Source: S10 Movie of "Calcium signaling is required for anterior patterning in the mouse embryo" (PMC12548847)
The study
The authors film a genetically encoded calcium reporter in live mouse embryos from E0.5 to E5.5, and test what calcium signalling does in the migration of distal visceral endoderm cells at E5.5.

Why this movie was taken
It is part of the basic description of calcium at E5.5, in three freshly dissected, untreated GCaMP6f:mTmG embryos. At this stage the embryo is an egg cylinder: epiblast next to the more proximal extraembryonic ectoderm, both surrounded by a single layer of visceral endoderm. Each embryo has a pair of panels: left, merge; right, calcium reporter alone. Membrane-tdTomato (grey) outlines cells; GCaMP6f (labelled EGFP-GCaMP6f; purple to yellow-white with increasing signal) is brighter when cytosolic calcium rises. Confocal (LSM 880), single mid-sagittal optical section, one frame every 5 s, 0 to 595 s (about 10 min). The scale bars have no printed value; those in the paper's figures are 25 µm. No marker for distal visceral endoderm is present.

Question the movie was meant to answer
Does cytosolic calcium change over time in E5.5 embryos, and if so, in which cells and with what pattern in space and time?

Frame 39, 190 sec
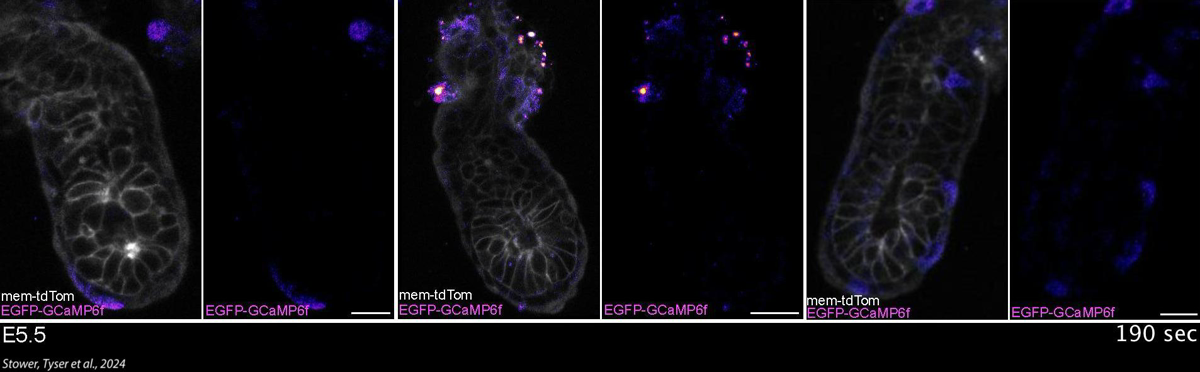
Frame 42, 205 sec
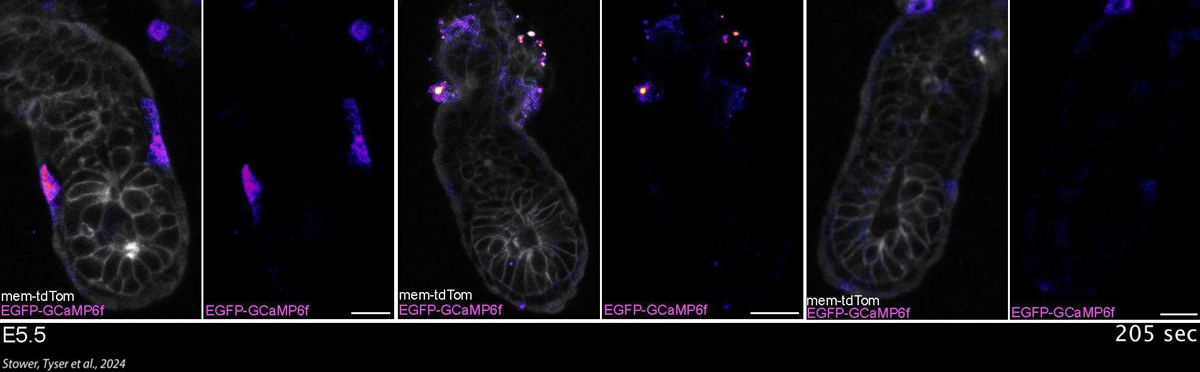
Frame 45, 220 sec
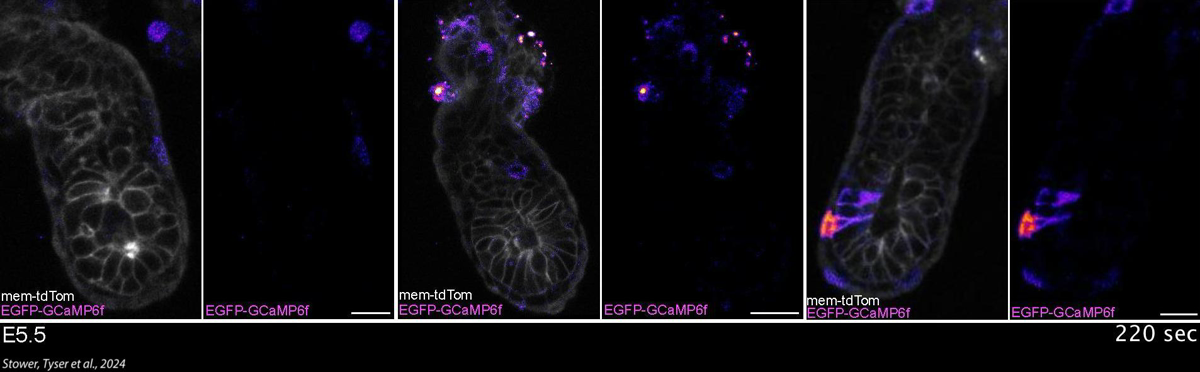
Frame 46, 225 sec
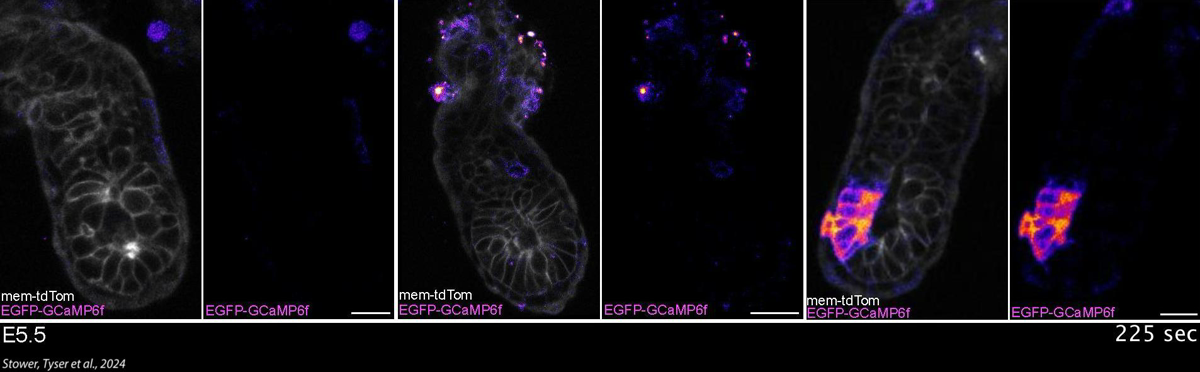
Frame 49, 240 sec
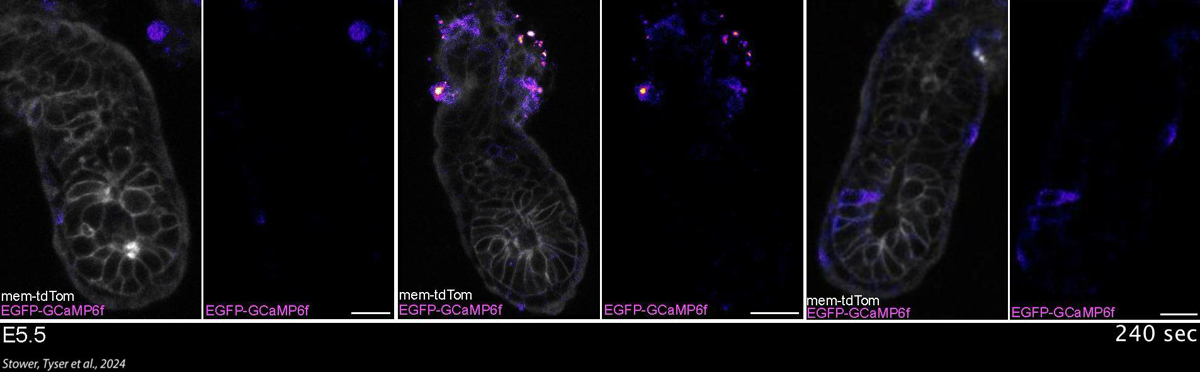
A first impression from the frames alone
A block of epiblast fires together once, one frame after an outer-layer cell beside it. Seen: an outer patch lights at 215 s while the adjacent epiblast is at baseline. By 220 s it is among the brightest signals in the cylinder and a few epiblast wedges are lit. A block of several cells is lit by 225-230 s and mostly dark by 240 s. It is brighter and more collective than the endoderm transients, and it never recurs. Inference: one endoderm cell may trigger a coupled group of epiblast cells through gap junctions or released ATP, which would be a route from the outer to the inner tissue. Alternatives are an epiblast trigger outside the section, a stimulus shared by both layers, or a dying or damaged outer cell.

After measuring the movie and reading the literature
Outer cell's calcium flash precedes inner-tissue calcium wave
In one of three early mouse embryos, a cell of the outer layer raised its calcium about five seconds before a single wave of calcium spread through a block of inner cells beside it, an event the authors already show and of a kind they already describe as a possible trigger.

The event is real. In one of three embryos, an outer-layer patch brightens at 215 s while the adjoining epiblast is at baseline. One frame later two epiblast cells are lit; by 225-230 s a block reaching the cavity is bright; by 245 s all is dark. It happens once in ten minutes and is the only block among 74 events detected in the embryonic halves, covering 4,050 pixels against 983 for the next largest. It follows cell outlines, with no repeated frames and no drift at the event. 'Fires together' needs correcting: cells are recruited over two frames.

The order repeats in S14, where an outer cell reaches 85% of peak before any epiblast ROI rises. It does not repeat everywhere: S13 and S15 waves start centrally or apically with no clear outer-cell lead. So 2 of 4 waves seen have the lead. S9 has no block in 120 frames; S12 was only sampled.

The source paper already has this. Fig 2C shows this burst, S2 Fig appears to include its kymograph, and Fig 4B with the Results reports a visceral endoderm transient before 5 of 19 epiblast waves. The Discussion suggests the endoderm cell as a trigger, to be tested.

Cause is untested, here and there. Apposition and repeated order favour a trigger. Against it, most waves lacked a recorded lead, endoderm transients are frequent and as bright ones have no epiblast response, and a single section can miss an earlier source. One epiblast cell lights at the same frame as the wedge although it looks separate from the outer patch in this plane. Gap junctions and ATP are conjecture. Damage is unlikely: the cell returned to baseline without visible change of outline.

Two details are not in the text, each from one event. The paper says the endoderm transient outlasts the wave, as in S14; here the outer patch is at 0.23-0.30 of peak at 235 s while most epiblast is at 0.83-0.94, though only one plane of that cell is seen. And the wedge touching the outer cell is brighter basally at onset (0.65 against 0.30), while the other measured cell is apical-first, as the paper reports for all cells. One cell each way, at 5 s sampling, settles nothing.

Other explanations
1. Epiblast or other trigger outside the section (about 35%). For: one optical plane; the more proximal epiblast cell lights at the same frame as the wedge, apically first, and looks separated from the patch in this plane. S13 and S15 begin centrally or at several apical points with no clear outer-cell lead. Against: in S14's near-full volume the outer cell is first.
2. Shared stimulus or chance coincidence (about 20%). For: 36 events in this embryo's embryonic half in 10 min, and another outer cell was already lit at 210 s. No chance rate was computed. Against: tight apposition here and in S14; this patch fired strongly only once.
3. Dying or damaged outer cell (about 4%). Against: baseline by 245 s and no visible blebbing or extrusion. No death marker.
4. Artefact (<1%): no repeated frames, no drift at the event.

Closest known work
PMC12548847 (source, opened; the only paper opened): same event plotted, same VE-before-epiblast order counted, same trigger idea. Left as new: only two unreported details, each seen in one event. The VE patch fades before the epiblast (the paper says VE transients outlast the wave), and one wedge is brighter basally at onset (the paper says all epiblast cells analysed, N = 3 embryos, run apical to basal).
PMC5640625 (search abstract only): astrocyte calcium waves by gap junctions and ATP; different tissue.
PMC6409003 (search abstract only): injury-evoked calcium waves in corneal endothelium; different trigger.
Six searches returned no other report of VE-to-epiblast calcium waves.

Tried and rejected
Inverting the colours with an ImageJ 'Fire' table fitted imperfectly (median residual 29); RGB sums used as a second measure, same order. First drift check returned zero everywhere without a control and was replaced by one that recovers a known shift. Automatic scan of S12 failed: its bright first frames merged everything into one component. The S9 scan worked: largest of 82 events 540 px of 65,280, a small epiblast patch at 545-555 s near the cavity but no block. Amplitude as what marks the trigger cell: rejected, with the caveat that display scaling may differ between embryos.

